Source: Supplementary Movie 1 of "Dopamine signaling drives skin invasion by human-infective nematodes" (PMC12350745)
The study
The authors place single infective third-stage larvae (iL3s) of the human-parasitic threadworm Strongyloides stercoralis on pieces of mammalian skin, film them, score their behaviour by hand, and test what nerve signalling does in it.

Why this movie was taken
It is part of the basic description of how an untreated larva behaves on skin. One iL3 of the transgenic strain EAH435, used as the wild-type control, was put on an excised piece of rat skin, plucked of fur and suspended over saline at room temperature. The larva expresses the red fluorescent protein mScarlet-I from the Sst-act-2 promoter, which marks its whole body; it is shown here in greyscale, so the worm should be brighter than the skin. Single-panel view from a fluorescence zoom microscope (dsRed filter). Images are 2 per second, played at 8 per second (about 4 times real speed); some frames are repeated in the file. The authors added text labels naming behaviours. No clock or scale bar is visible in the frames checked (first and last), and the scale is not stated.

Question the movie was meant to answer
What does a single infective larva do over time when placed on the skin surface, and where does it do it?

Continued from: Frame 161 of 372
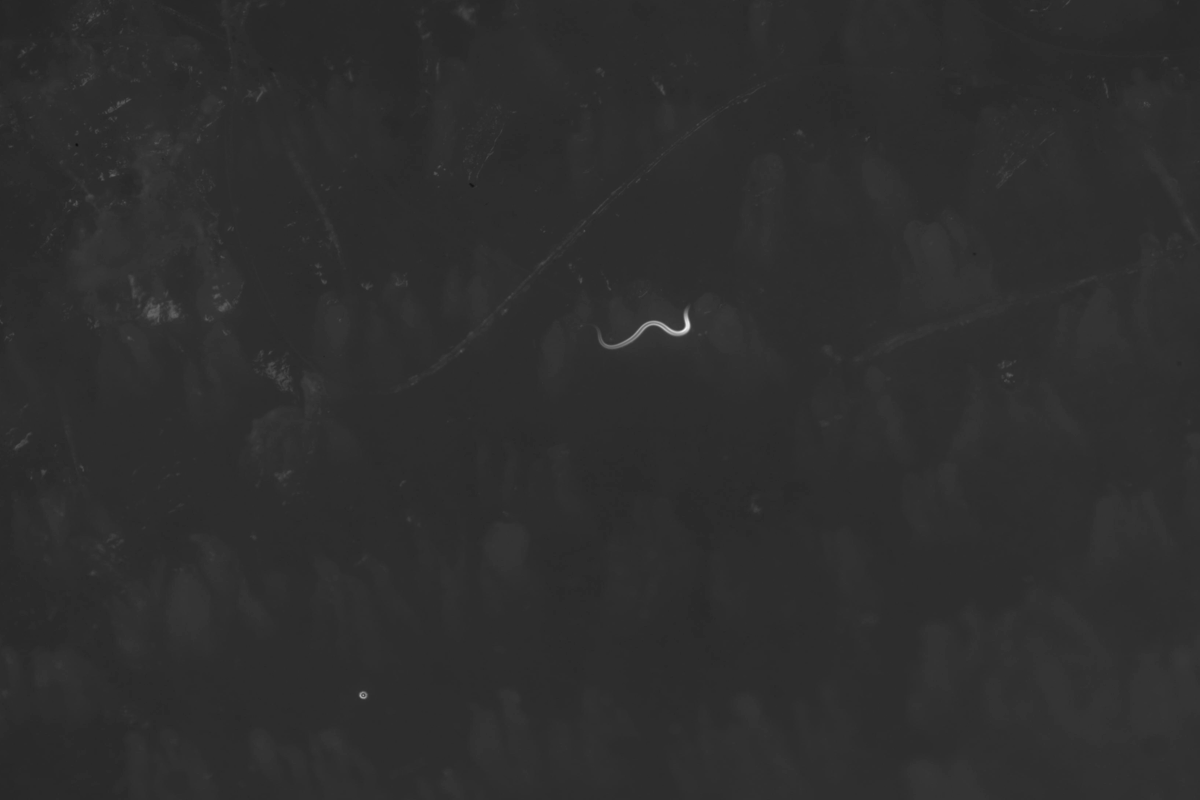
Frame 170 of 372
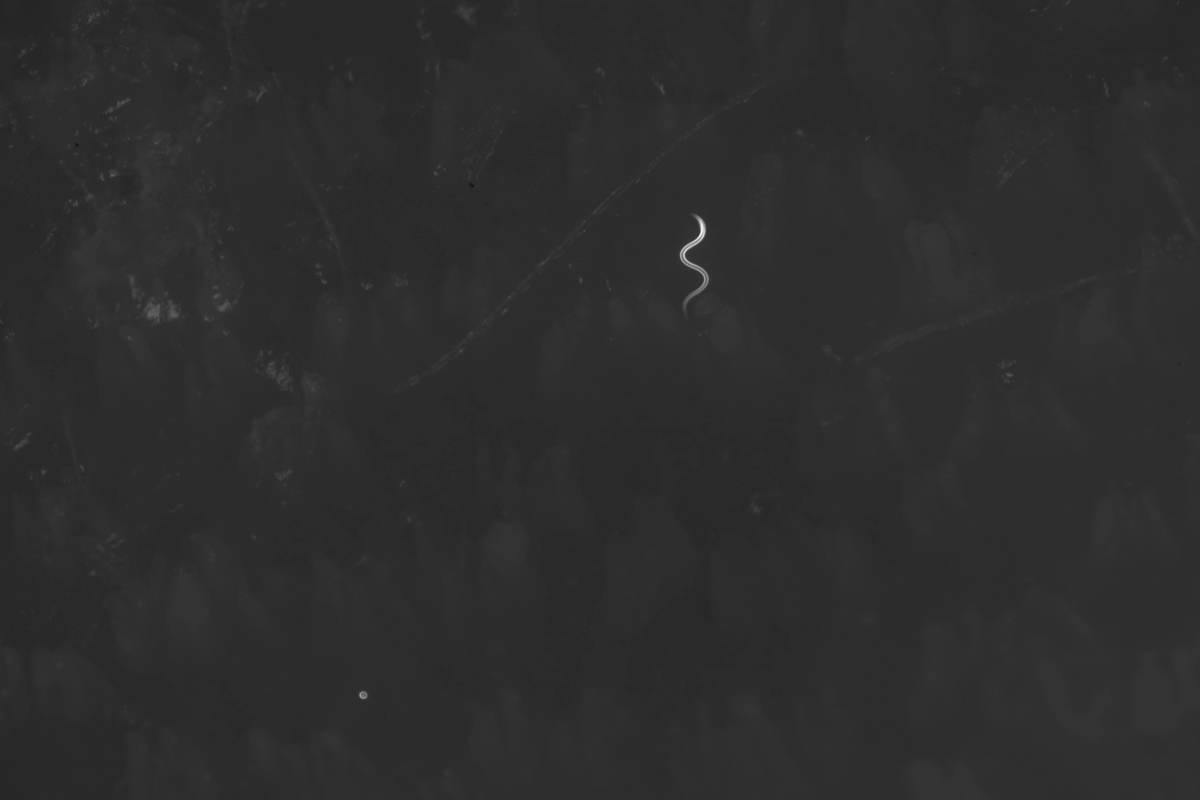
The larva makes a third push, a very brief one, then crawls on without gaining a hold. Its head shortens into a blunt, bright hook under the authors' "Push" label, as in earlier pushes, then extends again almost at once. The rear hardly advances and does not buckle, so the body-wall muscles probably load the tip only lightly. This looks more like a quick test of the skin than a sustained entry attempt. Whether touch receptors or simple lack of grip ended it is not visible.

The larva then covers over half a body length head first, its rear following the same curve until the whole body runs roughly at right angles to its former course. The head was already turned that way before the push, so the push did not start this turn; biased head and neck bending probably did.

I earlier played down the head hook as a sign of pushing; a push followed soon after, and this one needed no visible buckling.

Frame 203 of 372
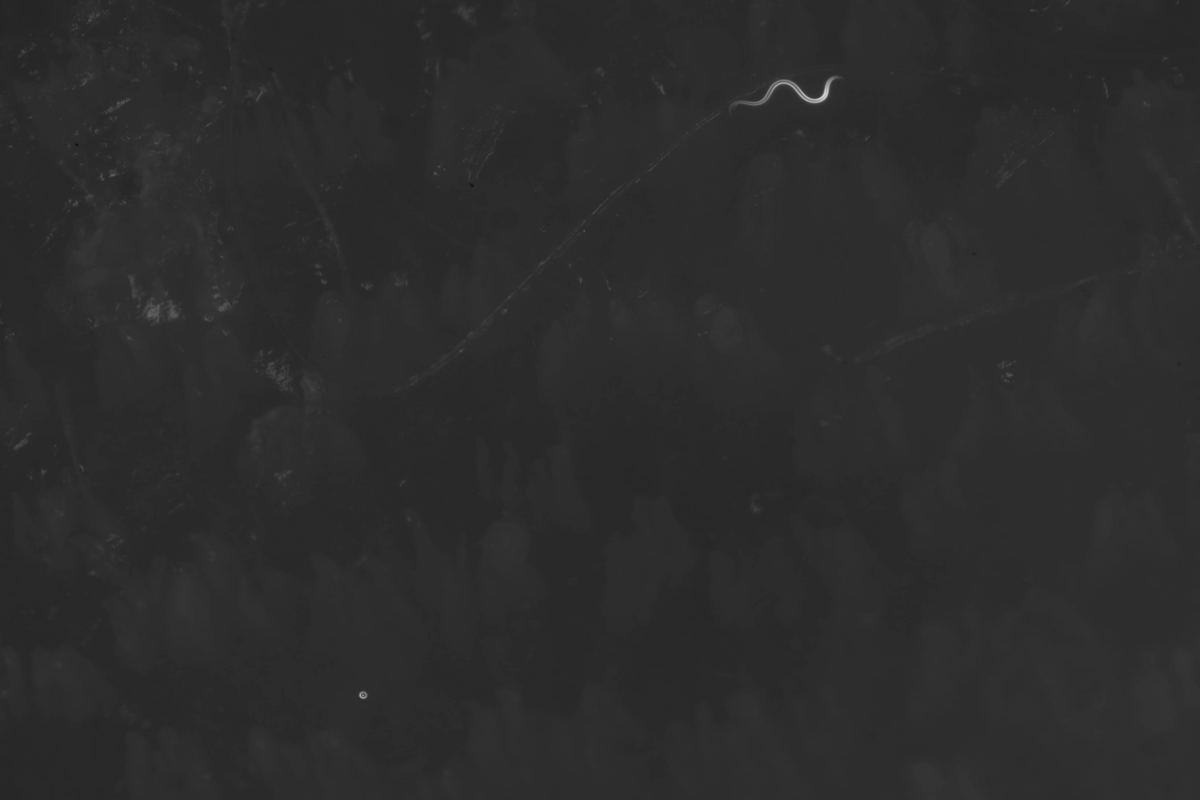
The larva keeps exploring without a push label, but it stops twice at the hair it slipped under earlier. At first contact its head becomes bright and blunt beside the hair and its body hardly advances for about four seconds, much as in the scored pushes, although the authors do not score one. The head then bends sharply back across its line of travel, and the body follows around the bend and runs roughly alongside the hair. The larva touches it again with a hooked head, makes little progress for two or three more seconds, and crawls on across the hair's far end.

The head bends first and the rear follows, so this is forward steering by the head and neck muscles, not a reversal. Touch receptors in the head may have biased the turn and the stops, but the earlier uninterrupted crossing shows that this contact does not always redirect the larva, so coincidence remains possible.

The head turns bright and compact at both stops without a scored push, so that shape alone is not a reliable sign of one. The whole body stays visible, with no sign of entry.

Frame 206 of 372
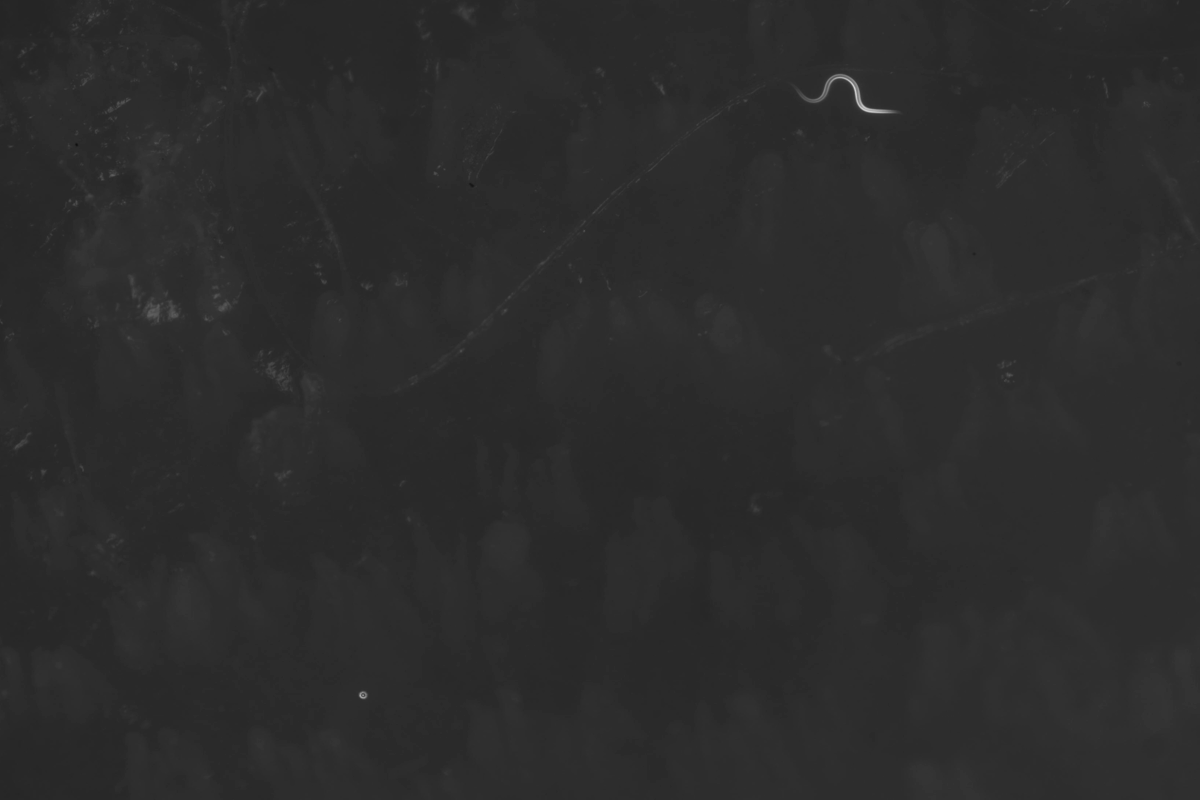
The larva keeps crawling and clears the far end of the hair without pushing there. Its head swings over one side, dips deeply to the other, then extends ahead, and it advances about half a body length in roughly one and a half seconds. The older bends stay almost fixed on the skin while the tail is drawn through them, so the body-wall muscles are still passing each wave tailward with little slip.

The newest bend is deeper than the one before and carries the head a little to one side of its former course. Motor neurons of the head and neck probably held one side contracted slightly longer before reversing, so small differences between successive swings could add up to steering. A response to skin texture is also possible.

The bright, curved front opens smoothly into a thin, tapering tip that advances freely. This again suggests that a bright bend near the head can be ordinary crawling, not probing.

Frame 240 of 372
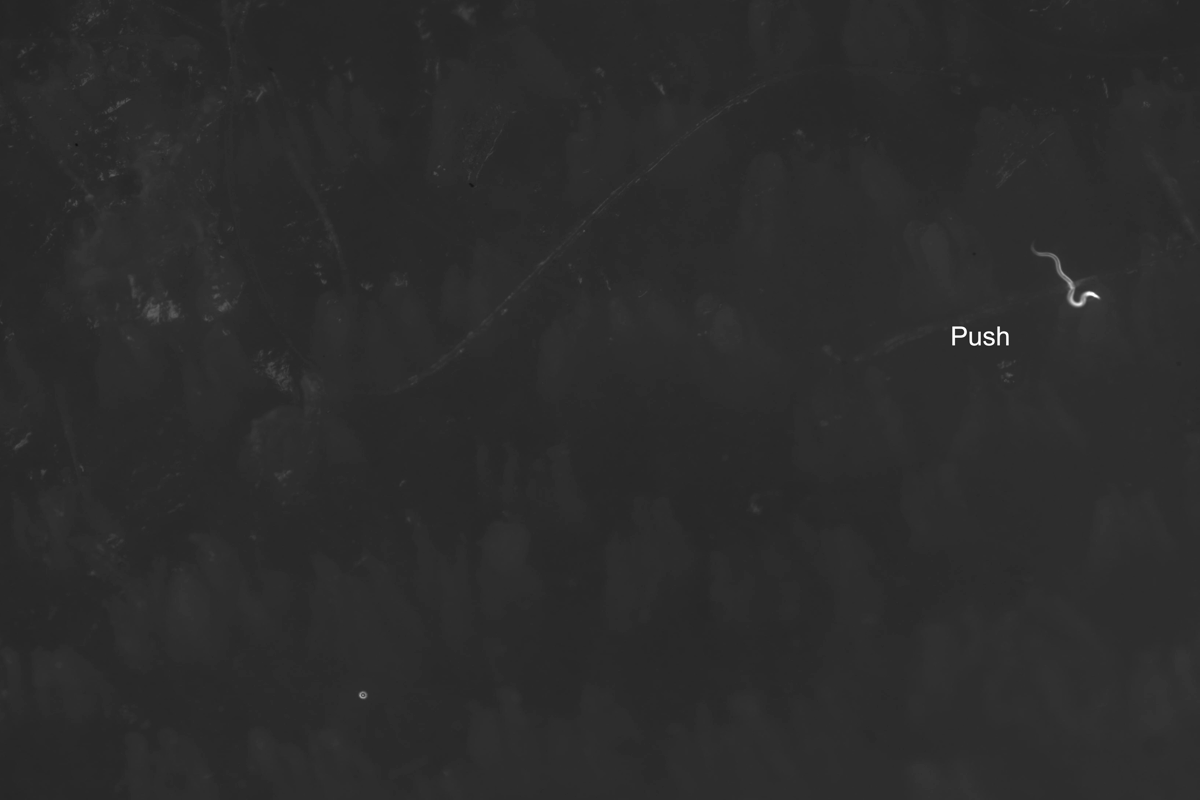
The larva changes from crawling to repeated testing of one small area, making its fourth and fifth scored pushes on either side of a second thin line. It first crawls about two body lengths head first with open, regular bends. Just short of the line, its head becomes a bright, blunt hook under the "Push" label. The label clears, and the larva creeps beneath the line with shorter, tighter bends, then pushes again just beyond. Its signal dims where the line lies over it, so this is probably another loose hair.

Between the two pushes the head advances only about a third of a body length, while the rear keeps closing up. By the second push the front is folded into a tight U, so body-wall muscle thrust is probably buckling the larva against a resisting head. Neither push is scored as a puncture, and the whole body remains visible.

During the fifth push the middle of the body still lies under the hair, as the rear did during the first push. A hair overhead might hold the body down and give it something to brace against, or touch there may favour pushing. The larva slipped under the earlier hair without a push, however, so this could be chance, or a short-lived nervous state that keeps it probing locally.

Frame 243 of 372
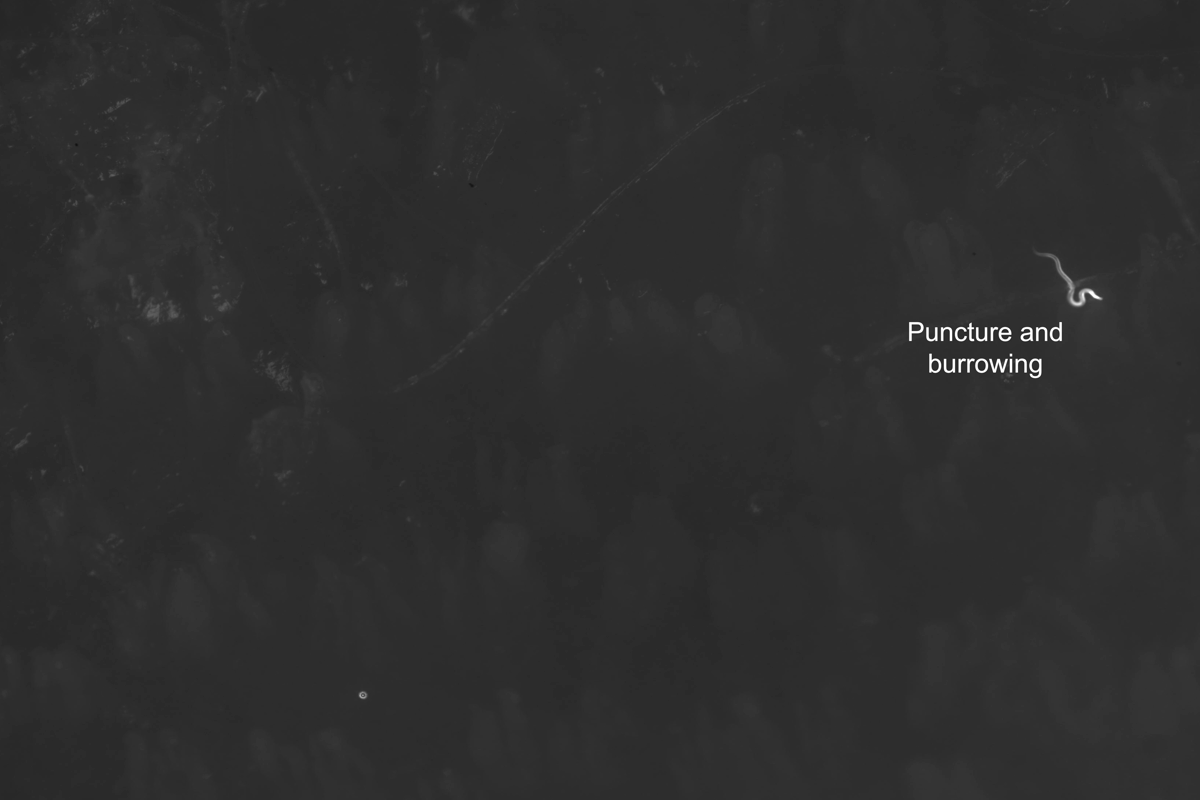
The larva's fifth push turns directly into its second scored puncture: the authors now label it "Puncture and burrowing" at the site just beyond the hair. The head does not move to a new place first. The tip stays almost fixed while the tail creeps in slightly and the arch just behind the head sharpens, so body-wall muscle thrust is still being delivered against a resisting point, and the tip has probably just caught in or broken the keratinised layer.

Posture barely changes across this transition, so push and puncture are probably one continuous motor act whose outcome depends on whether the skin yields. Local weakness, accumulated force or secreted proteases could tip that balance, but none is visible. This updates my last note, since the fifth push did lead to a puncture.

Essentially the whole body still lies on the surface, so any entry is shallow, and the earlier aborted attempt shows that this stage can be reversed.

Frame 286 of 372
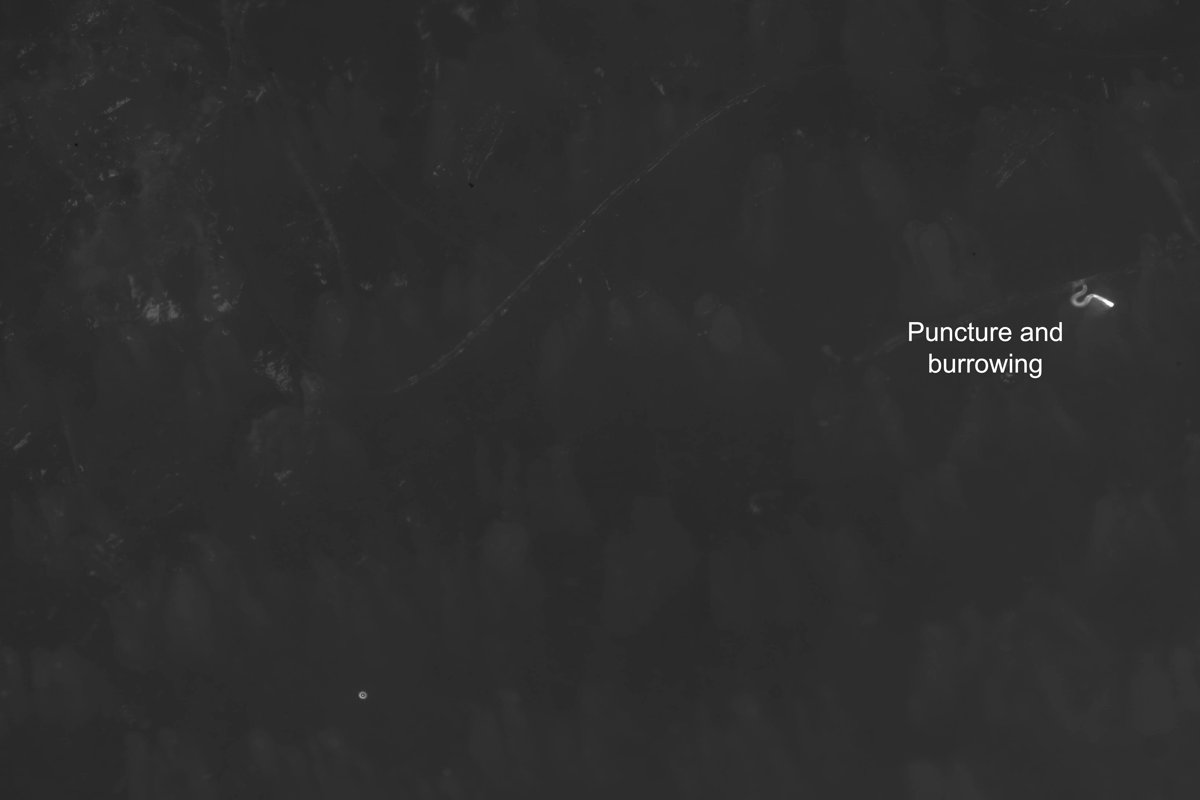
The larva is turning its second puncture into burrowing, with its body gathering behind a front end that becomes fixed and beginning to feed into the skin. The visible front first slips forward by about a tenth of a body length, and its tip looks thin and dim while it does so. It then stops, brightens and opens from an arch into a straight rod. The trailing tail is drawn in quickly and the rear folds up beneath the hair, which may hold it down and give it something to push against. In the first attempt the body looped and swung without obvious advance; here the body-wall muscles seem to push along one steady line. A narrow hole or channel in the keratinised layer would straighten the front this way, though stiffening by muscles on both sides is possible.

Over about 17 seconds roughly a third of the body length is lost from view, and a faint glow appears beside the front once the tip has stopped, probably mScarlet-I light scattered from a buried part. Overlapping bends and a tail partly hidden by the hair make the exact loss uncertain. Most of the larva remains outside, so entry is partial and may still be reversible.

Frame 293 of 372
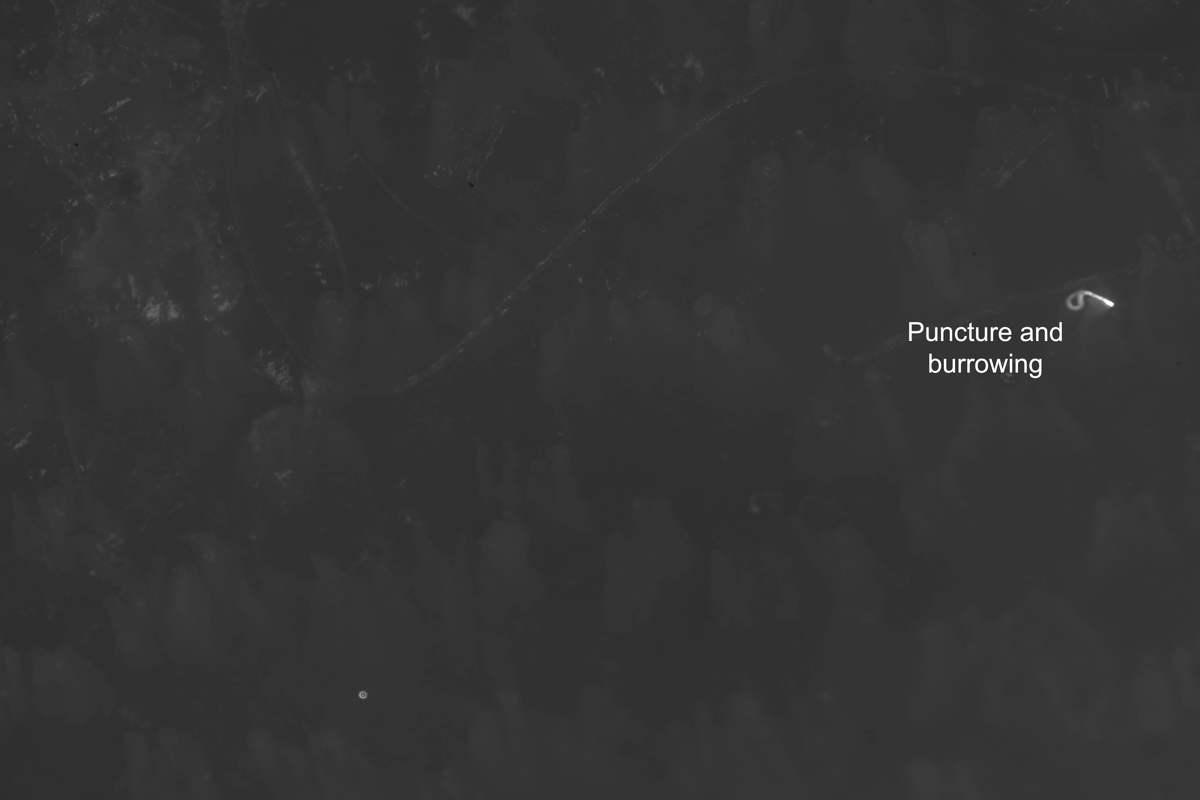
The larva is still driving its rear against the fixed front end, though little more of it seems to enter in this short interval. Over two or three seconds the straight, bright front neither shifts nor turns, while the thin rear goes from an open S to a small, nearly closed loop just behind it. The tail comes away from the hair and then the loop closes. Body-wall muscles are probably still sending bends tailward; with the front held in line, that thrust should push along the body's axis into the skin.

The exposed body is no shorter than before once the part of the tail that lay under the hair is counted, so the folding shows effort rather than progress. The more telling sign is that the rear reshapes strongly without moving the front, which fits a firm hold in the keratinised layer. Much of the body is still outside, and the authors' "Puncture and burrowing" label is unchanged.

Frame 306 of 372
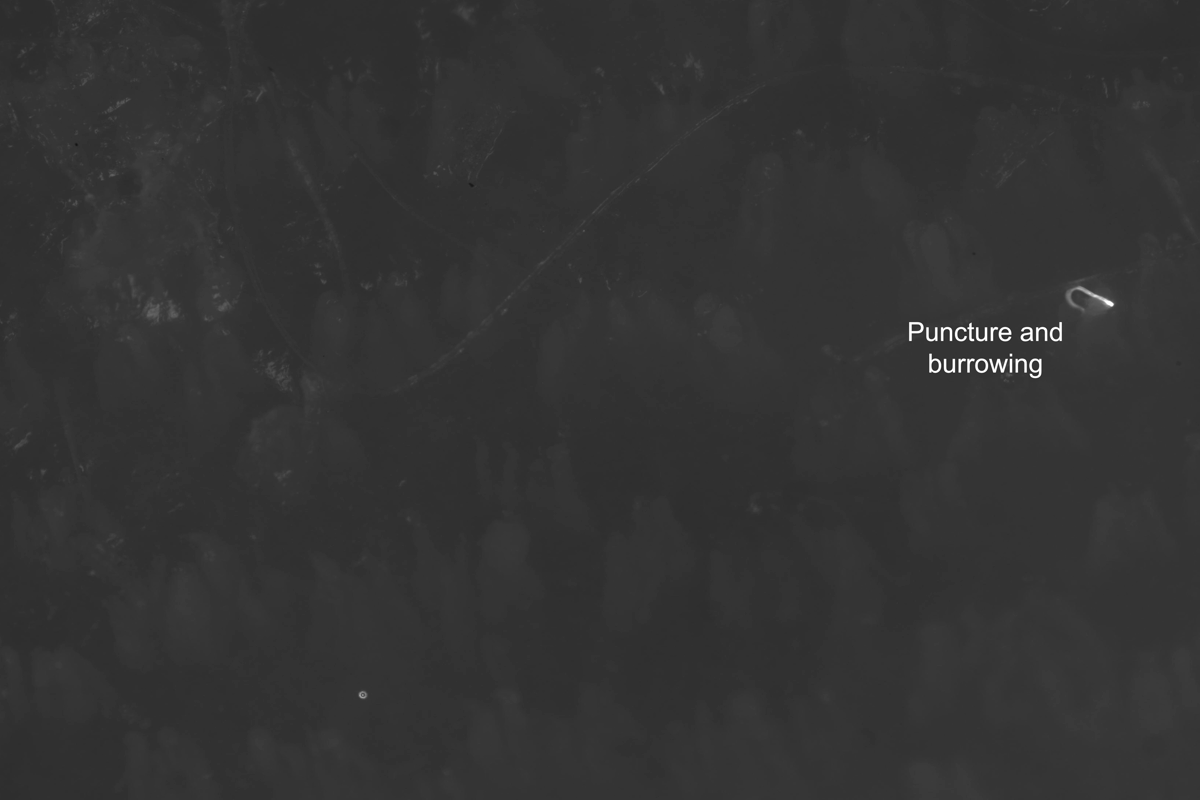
The larva is still anchored and working, but its muscle effort now seems to reshape the rear more than carry it into the skin. The bright front stays at the same point and angle while the small rear loop opens through an S into a broad hook, and the tail swings outward, then curls beneath the body toward the front. The straight section lengthens backward as the bend behind it shifts tailward. In free crawling, bends stayed nearly fixed on the skin while the body slid through them; here they move along a body that hardly advances, as expected if tissue resists the held front.

The visible length shrinks by only about a twentieth in some five seconds, close to what tracing can resolve. The faint glow beside the front persists and does not clearly grow, so the buried part is probably not lengthening much. Burrowing is probably slow or stalled, though the larva keeps its hold longer than during the aborted attempt.

